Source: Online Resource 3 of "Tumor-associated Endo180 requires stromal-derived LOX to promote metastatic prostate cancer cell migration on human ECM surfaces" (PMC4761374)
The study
The authors film three human metastatic prostate cancer cell lines (PC3, VCaP, DU145) on tissue culture plastic, rat-tail type I collagen, and matrix laid down by human fibroblasts or bone osteoblasts. They ask how the surface, the collagen receptor Endo180 and the collagen-crosslinking enzyme LOX bear on the way cells move.

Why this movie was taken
It shows DU145 cells, from a brain metastasis, on plain tissue culture plastic, the reference surface for the other substrata. No genetic change or drug treatment is stated. The images are greyscale and no fluorescent marker is described for this movie. Cells were seeded sparsely in a 96-well plate, allowed to adhere, then imaged live at 37 °C in 5% CO2. Single panel, no printed clock or scale bar. The caption gives 2 frames per hour for 24 h, but the file has only 22 frames, so the real interval between frames is uncertain.

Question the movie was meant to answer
What shapes do DU145 cells take on plastic, and do they move singly or together over time?

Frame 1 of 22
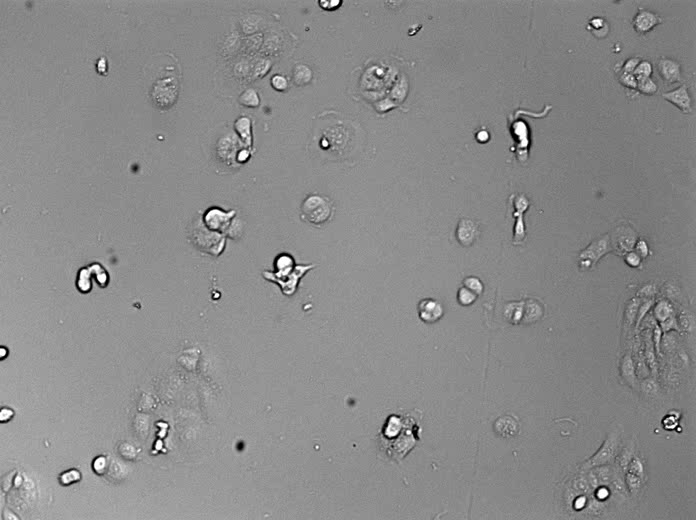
DU145 cells are a carcinoma line that keeps an epithelial habit. In other work adherens junctions hold their colonies together, and losing P-cadherin, but not E-cadherin, breaks the contacts (PMC2910720), while integrins grip the matrix and serum proteins adsorbed to the plastic. Actin polymerisation pushes out a thin lamella, new adhesions anchor it and myosin pulls the rear along, so each cell's path depends on the balance between traction and cell-cell adhesion. Bare plastic offers no fibres to guide it, making it the baseline against collagen and cell-laid matrices, but it is not featureless: a fine straight line, probably a scratch, crosses this field beside two narrow, elongated bodies. The movie asks whether cells here travel alone or as groups.

The population has attached but is unevenly spread, and already mixes both arrangements. Several islands hold closely apposed, flattened cells, some fringed by a broad, thin lamella. Between them sit pairs and single cells, many round and flat with lamella all around and no obvious front, so probably not yet polarised; a few are elongated or angular. Because contrast in this unlabelled view rises with thickness, the bright, dark-rimmed cells must be rounded up: poorly attached, entering division or dying, which one frame cannot separate. The islands could be clumps from seeding, daughters that stayed together or cells that met by crawling, and no movement can be judged yet.

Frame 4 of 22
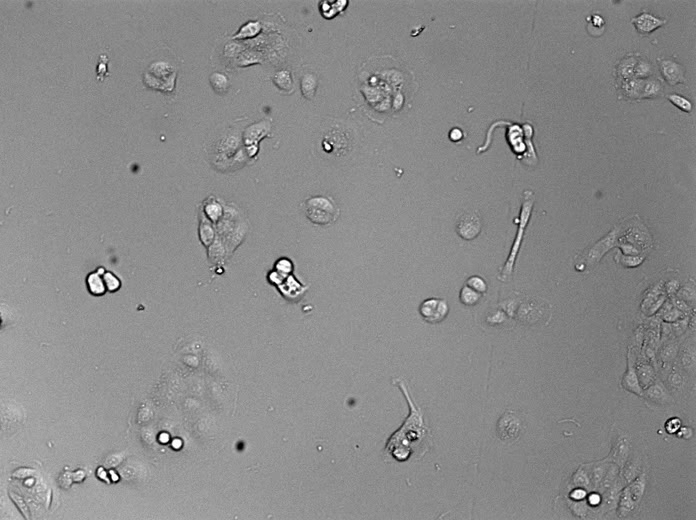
The cells are remodelling their shape and grip, and both single and group behaviour is now visible. One small cell below the upper-left island crawls steadily off alone, while two isolated bodies polarise: a short, narrow form (one cell or an aligned pair) stretches to about twice its length as a long spindle, and a compact one sends a tapering process beyond its earlier footprint. That fits protrusion rather than a tail left behind, probably driven by actin at the tip with the rest still anchored. The spindle lies beside the scratch and within about 10° of its direction; cultured cells often align along grooves (PMC7642591), so the plastic may be guiding it.

Division is already seeding neighbours. Near the lower-left corner an oblong, two-part cell becomes two small cells that flatten together. In a small group left of centre, a thick cell gives way to two rounded cells that begin to flatten, probably another division. Elsewhere contacts hold: the large right-hand island changes outline and internal arrangement without breaking up, and a piled cluster nearby flattens into a sheet.

Several discoid cells barely move, so spreading alone does not make a cell migrate. One thick cell's long process swings between frames, so it is probably unattached.

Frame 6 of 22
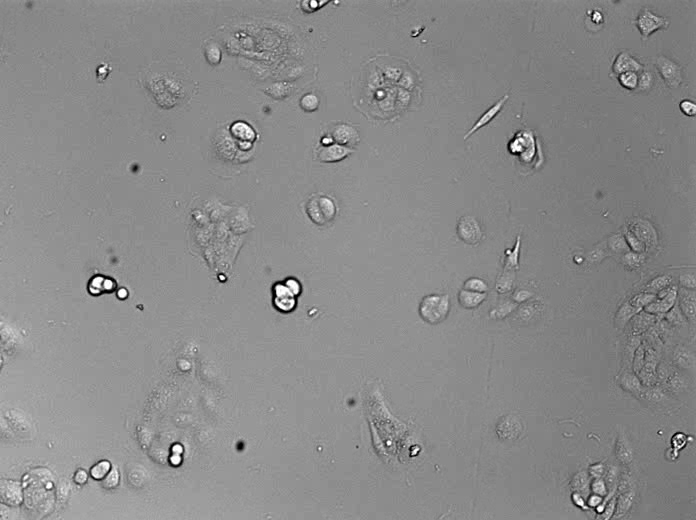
Cell division is now adding neighbours to this population. The discoid cell in the middle of the upper field lifts into a smooth sphere, then is replaced by two flattened cells lying side by side. The sequence fits mitotic rounding, when adhesions are dismantled and the cortex stiffens, followed by respreading, and it strengthens the idea that daughters seed groups.

Contacts also outlast strain. The long spindle noted earlier was a pair, not one cell: its two bodies draw apart along a thin thread, then the upper one comes back to its partner, now touching the small group below. Contraction of the thread probably helped. The upper-left island spreads thinner and takes in an adjacent single cell, so groups grow by capture too.

Polarity is short-lived: the tapering process near the lower centre shortens and its cell flattens broadly. A free spindle newly appears near the thick cell that had the swinging process, but its origin is unclear.

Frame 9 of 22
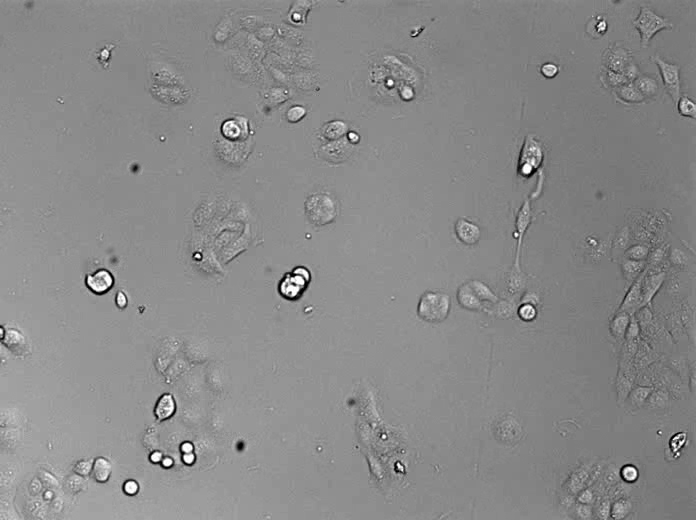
The groups are merging and stretching rather than dispersing. On the right, the cluster above the large island spreads until the two form one continuous sheet; one of its cells briefly thickens and then flattens again. In the small central group, the tethered pair draws apart once more: its upper body climbs on a lengthening thread while its partner stays anchored, and it now reaches the thick cell's long process. Opposing traction across a persistent link probably stretches this chain, which now runs almost exactly parallel to the scratch beside it; contact guidance could be setting its direction.

The free spindle shortens into a compact cell just beyond its former upper end, if it is the same cell, so single-cell polarity again collapses quickly. In the faint lower-left island, a thick, pointed cell replaces part of the flat margin, suggesting loss of grip, and a flat cell gives way to two small spheres, a probable division.

The upper-middle daughters now share one discoid outline but keep a sharp boundary between them, so they remain two cells pressed together. The disc left of centre goes further: its two halves round up in turn and it flattens with more internal bodies than before, probably because cells divide inside a compact colony.

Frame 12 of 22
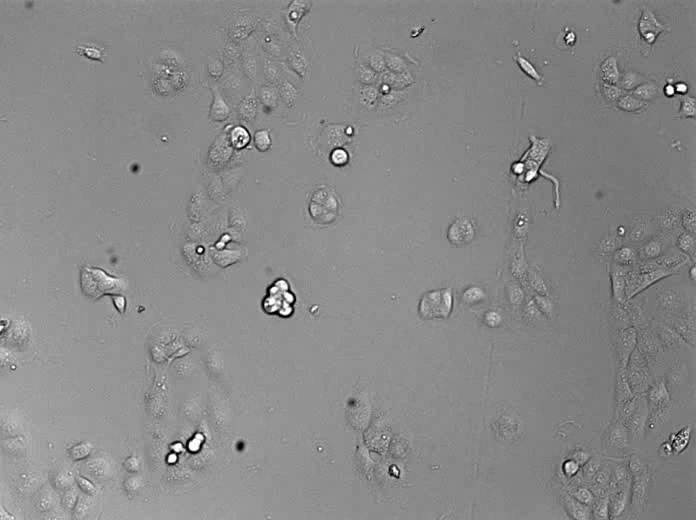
The islands are growing into longer assemblies through spreading and probable division. The upper-left island sends a tapered cell down beside the small pair below it, while the island beneath stretches upward, leaving a near-continuous column; weak cell-cell adhesions plus marginal traction probably allow this sliding without scattering. On the right, the large sheet extends down to the bottom cluster. Near the lower-left corner, a sphere gives way to two small cells that flatten together, a fuller division sequence than before.

Rounding proves reversible: the bright cell at the left spreads into an angular form contacting its small neighbour, and the pointed cell in the lower-left island flattens again. The lone disc in mid-field becomes a two-bodied dumbbell, then one disc, suggesting failed cytokinesis or overlapping daughters.

The central chain releases the thick cell's process and flattens into the group, so not every contact lasts. The two small lower-left spheres have not respread, which weakens my division reading; they may be dying or poorly attached.

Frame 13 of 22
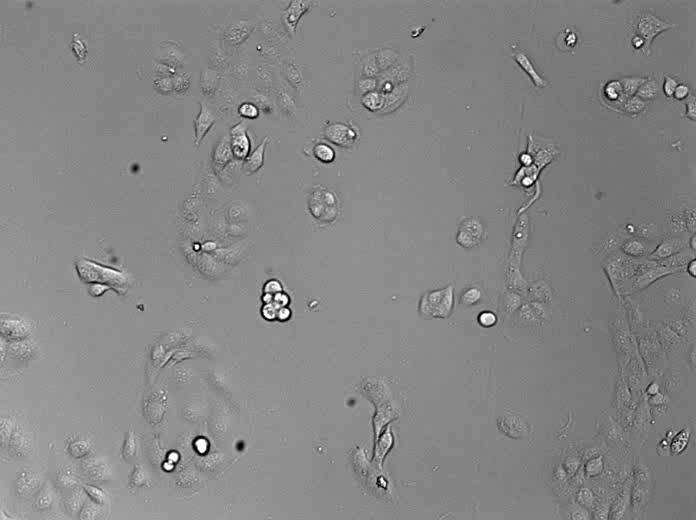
The groups are now trading contacts, with cells loosening and reconnecting while most assemblies persist. The tapered cell that had reached down from the upper-left island draws aside into a two-pointed spindle at the margin, so that bridge was brief. In the pair below, the bright sphere elongates as it spreads and its small neighbour becomes a teardrop, a return of grip and polarity. The central chain narrows and stretches upward, still parallel to the scratch, and the thick cell's process swings in to meet it, so last frame's release was temporary. The lower-centre group also draws into narrower, thicker bodies, probably because contractility outweighs spreading.

Rounding appears at several sites: a sphere sits at the upper-left island's lower edge, and the small cell beside the angular mid-field cell rounds up. Mitosis is plausible but unproven. The upper-right twin spheres flatten side by side, consistent with daughters respreading. The isolated grape-like cluster, which began the movie with pointed, attached arms, rearranges without respreading, suggesting it has lost its grip.

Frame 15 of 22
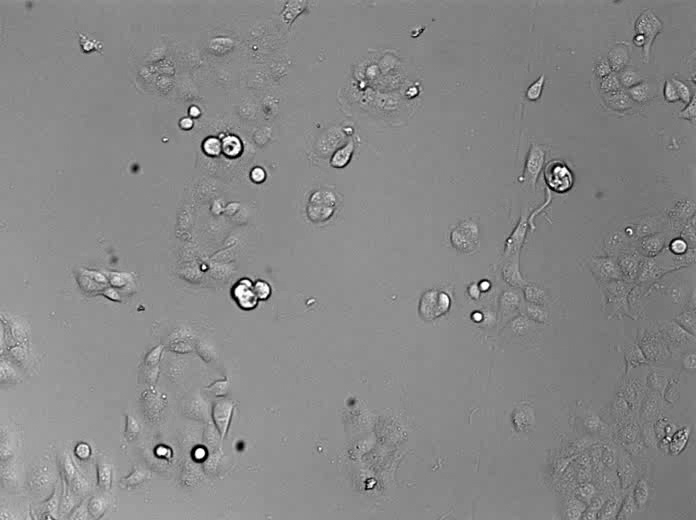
The cells are cycling grip on and off, and loss of grip does not usually mean leaving the group. The trio below the upper-left island gives way: its teardrop cell rounds up alone, while the other two become touching spheres. The neighbouring spindle first crawls down to meet them, then is replaced by two small spheres, probably its daughters. The sphere at that island's edge instead flattens again, so rounding alone does not show mitosis. A stronger division candidate is the sphere beside the angular mid-field cell, which becomes two small, touching spheres that then separate.

The thick cell with the long process and its bright neighbours draw into one large, many-bodied ball, probably by contraction and mutual adhesion, leaving one flat oval cell behind. The grape-like cluster compacts similarly and shifts about one cell diameter toward the island beside it; because it is not spread, it may be drifting or being pulled rather than crawling. On the right sheet, marginal cells thin to a strand and then withdraw, and the lower-left island's upper rim is drawn into a narrow arc of cells, while the lower-centre group flattens again. The left angular "cell" narrows and resolves into two bodies, so my single-cell reading may be wrong.

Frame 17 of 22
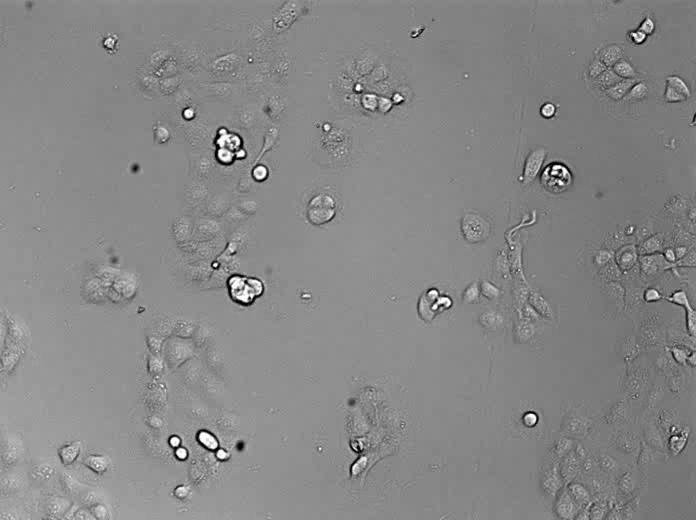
Division keeps adding cells, and most daughters stay where they are made. Within the right-hand sheet, a sphere becomes two small touching spheres that flatten among their neighbours. The cell above the upper-right island rounds with a small bright sphere already beside it and then shows two bodies, probably dividing too. Beside the central chain, the small spheres respread against the group, and the pair of small spheres at the upper-left island's edge separate as one of them begins to spread, supporting my division readings there. One body of the two-bodied disc left of the chain rounds and then becomes lobed while its partner stays flat, so that disc holds at least two cells acting independently.

Not all rounding fits mitosis. In the lower-left island, the pair of small spheres and the oval beside it persist without respreading; the pair looks like one body only when the two overlap. Such long rounding does not suit mitosis, so poor grip or death is more likely. The free teardrop elongates and then rounds, and a lone disc also rounds.

The long process that had hung from the thick ball has come away and stays with the tip of the central chain, where it curls. The chain has therefore lost its link to the ball and upper cell, probably because tension broke it at the ball's end.

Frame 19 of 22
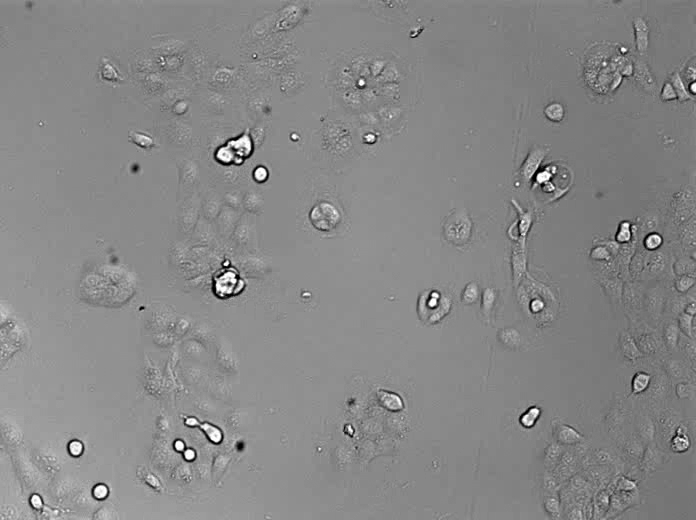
Cells are alternating between letting go of the plastic and gripping it again, while most groups persist. The thick ball at the right spreads a thin lamella around bright, still-rounded bodies, so its compaction was at least partly reversible, and the sphere above it flattens as a single cell. The two small spheres that replaced the spindle at the upper-left island's edge have now both respread: one flattens at the island, the other elongates and moves outward by about a cell diameter. That supports their being daughters, and shows one of them leaving. The isolated sphere above the lower-right sheet elongates into two lobes, which could be cytokinesis or a body beginning to extend. The long-lived oval in the lower-left island also develops a neck, though its unequal ends leave shape change possible.

Contacts still form and stretch. One of the probable daughters above the upper-right island pulls outward on a thread that then shortens and thickens, while the other flattens beside the island. The central chain straightens and its upper body advances, probably by renewed protrusion and traction, while a cell at its base rounds. The grape-like cluster, still rounded, now lies against the lower margin of the island below the upper-left group, probably held there by adhesion to its cells.

Two cells near the lower-left corner round up; mitosis or lost adhesion could explain both.

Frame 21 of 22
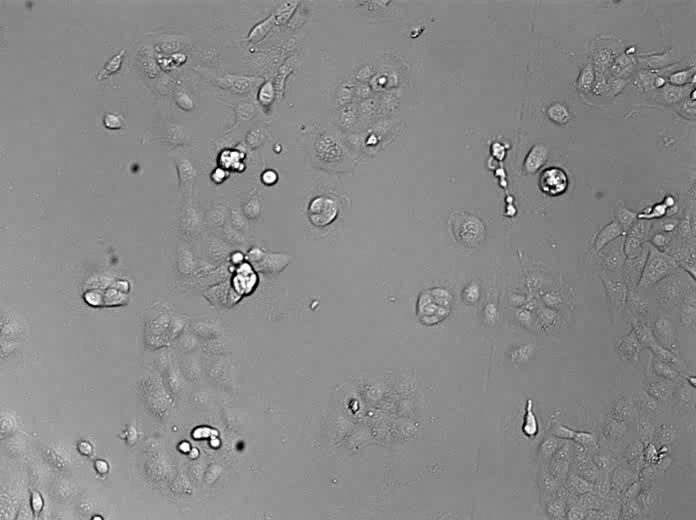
Tension inside the groups now pulls some contacts apart, while other groups contract together. The central chain first stretches into a thin, straight strand, still parallel to the scratch, that reaches the upper cell. Its upper part then collapses into a detached string of bright beads, while the anchored base flattens into a rosette. Membrane pearling after the strand let go is plausible, but so is death, because beading resembles apoptotic fragmentation. The thick ball beside it rounds up again, so its spreading was brief. The broad disc at the left rolls up along one edge, then draws into a compact cluster, probably as contractility overcomes adhesion at the margin.

Division continues at several sites. One lower-left sphere becomes two that separate and begin flattening, one in the right sheet resolves into two bodies among its neighbours, and a cell at the margin of the lower-right sheet rounds and is then replaced by two slender cells side by side. The isolated two-lobed cell instead becomes bottle-shaped without separating, so it has not completed cytokinesis. Upper-right cells extend processes and join the nearby island, so contacts are also still being gained.

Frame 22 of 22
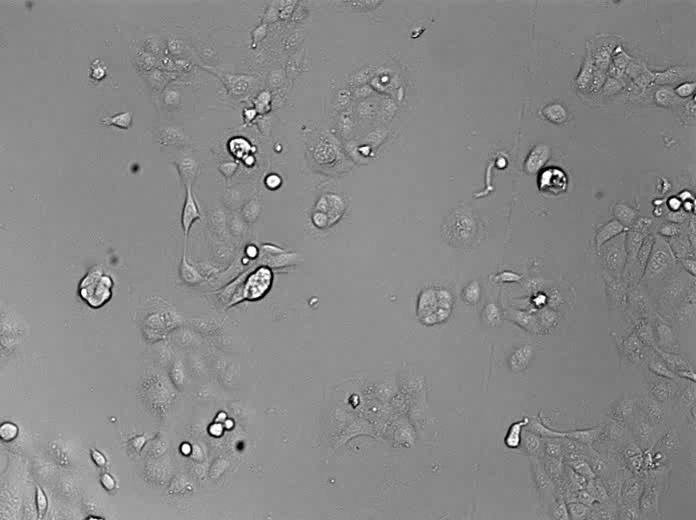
Contractile tension now reshapes the edge of the island below the upper-left group: its flat marginal cells narrow into a taut chain, with a spindle-shaped body held between neighbours by thin strands. Margin grip has probably given way to myosin pull while the cell-cell links hold. The disc at the left completes its contraction into a lobed ball.

Most of the beaded material from the central chain is gone, leaving a smooth strand ending in one sphere. The strand is about as long and as thin as the process that earlier hung from the thick ball and was carried on the chain, so it may be that same remnant; it therefore does not decide between pearling and death of the upper cell. A cell in the chain's former base rounds while another elongates. One of the slender cells on the lower-right sheet stretches a process to the bottle-shaped cell's neck, a new contact. The two lower-left bodies lengthen side by side, supporting daughters respreading. The lone upper-left spindle rounds while the cell below it becomes wedge-shaped.

Across the movie, DU145 cells on plastic mostly stay in shape-shifting groups that gain and lose contacts and grow partly by division, with limited, short-lived single-cell migration.

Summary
DU145 cells on plastic balance integrin grip, actin-driven spreading, myosin pull and cell-cell adhesion. Times are uncertain: 22 frames span about 10.5 h at two per hour, or 24 h at about 1.1 h per frame. At frame 1 (0 h), flat islands, pairs, rounded cells and single discs coexist. By frame 9 (4–9 h), the right-hand clusters have fused into a sheet, the tethered pair has stretched into a chain, and a free spindle has appeared and shortened. Around frames 12–13 (5.5–14 h), the left islands nearly connect and cells trade contacts. From frames 15 to 19 (7–21 h), cells repeatedly round up and respread. Some rounding leads to probable division, with daughters mostly flattening beside neighbours; some ends in a single flat cell, and a few bodies stay rounded throughout. By frames 21–22 (10–24 h), the central chain has broken and an island margin is drawn taut, while most groups persist. Groups therefore grow through probable division, spreading and capture, and the cell-covered share of the field rises from roughly 21% to 30%. There is no common direction of travel, but the central chain lies beside a scratch in the plastic and runs within a few degrees of it in later frames, so local contact guidance is possible. The adhesion and motor molecules are inferred, not imaged.

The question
The movie answers this partly. On plastic, DU145 cells take mixed, changeable shapes: flat polygons within islands, discs with lamella all around, occasional spindles and teardrops, and rounded cells. The flat epithelial-like form dominates in groups. Over time cells mostly stay together: islands merge and rearrange (frames 1, 9, 13 and 22), contacts stretch and sometimes break (frames 13, 17, 21 and 22), and single-cell migration is modest and brief (frames 4, 15 and 19). Coordinated travel of whole groups is not evident, so "together" here means cohesion more than collective migration. The companion PC3 movie on plastic shows more separate, elongated cells, so this cohesion is probably a trait of the line rather than of plastic. Coarse sampling, unsure cell identities, one field and no scale prevent measuring speed or persistence.

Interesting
First, some discs are probably compact colonies. The disc left of centre has two halves at frame 1, its halves round up in turn at frames 7–8, and straight borders later split it into about four compartments, all within one circular outline. Division inside a tightly adherent pair fits best (moderate confidence), though multinucleate or engulfed bodies remain possible. Membrane and nuclear labels with confocal stacks would separate these.

Second, the grape-like cluster starts with attached arms, rounds up, then shifts by more than two cell diameters to the margin of the island beside it by frames 18–19 and stays. It can be followed through every frame, so its identity is fairly secure; whether it drifts or is pulled is open. Rounded cells may be captured and held by cell-cell adhesion. Faster imaging, a viability dye and blocking of P-cadherin, which DU145 contacts depend on more than E-cadherin (PMC2910720), would test this.

Third, the central chain stretches beside the scratch, then its upper part turns to beads and a strand with one sphere remains (frames 20–22). Tension may have snapped the link and caused pearling, or the upper cell may have died; the final strand may be an older process carried on the chain, so it settles neither (low confidence). Scratch-free and patterned plastic would test guidance; laser cutting, a myosin inhibitor and a caspase reporter would test the break.

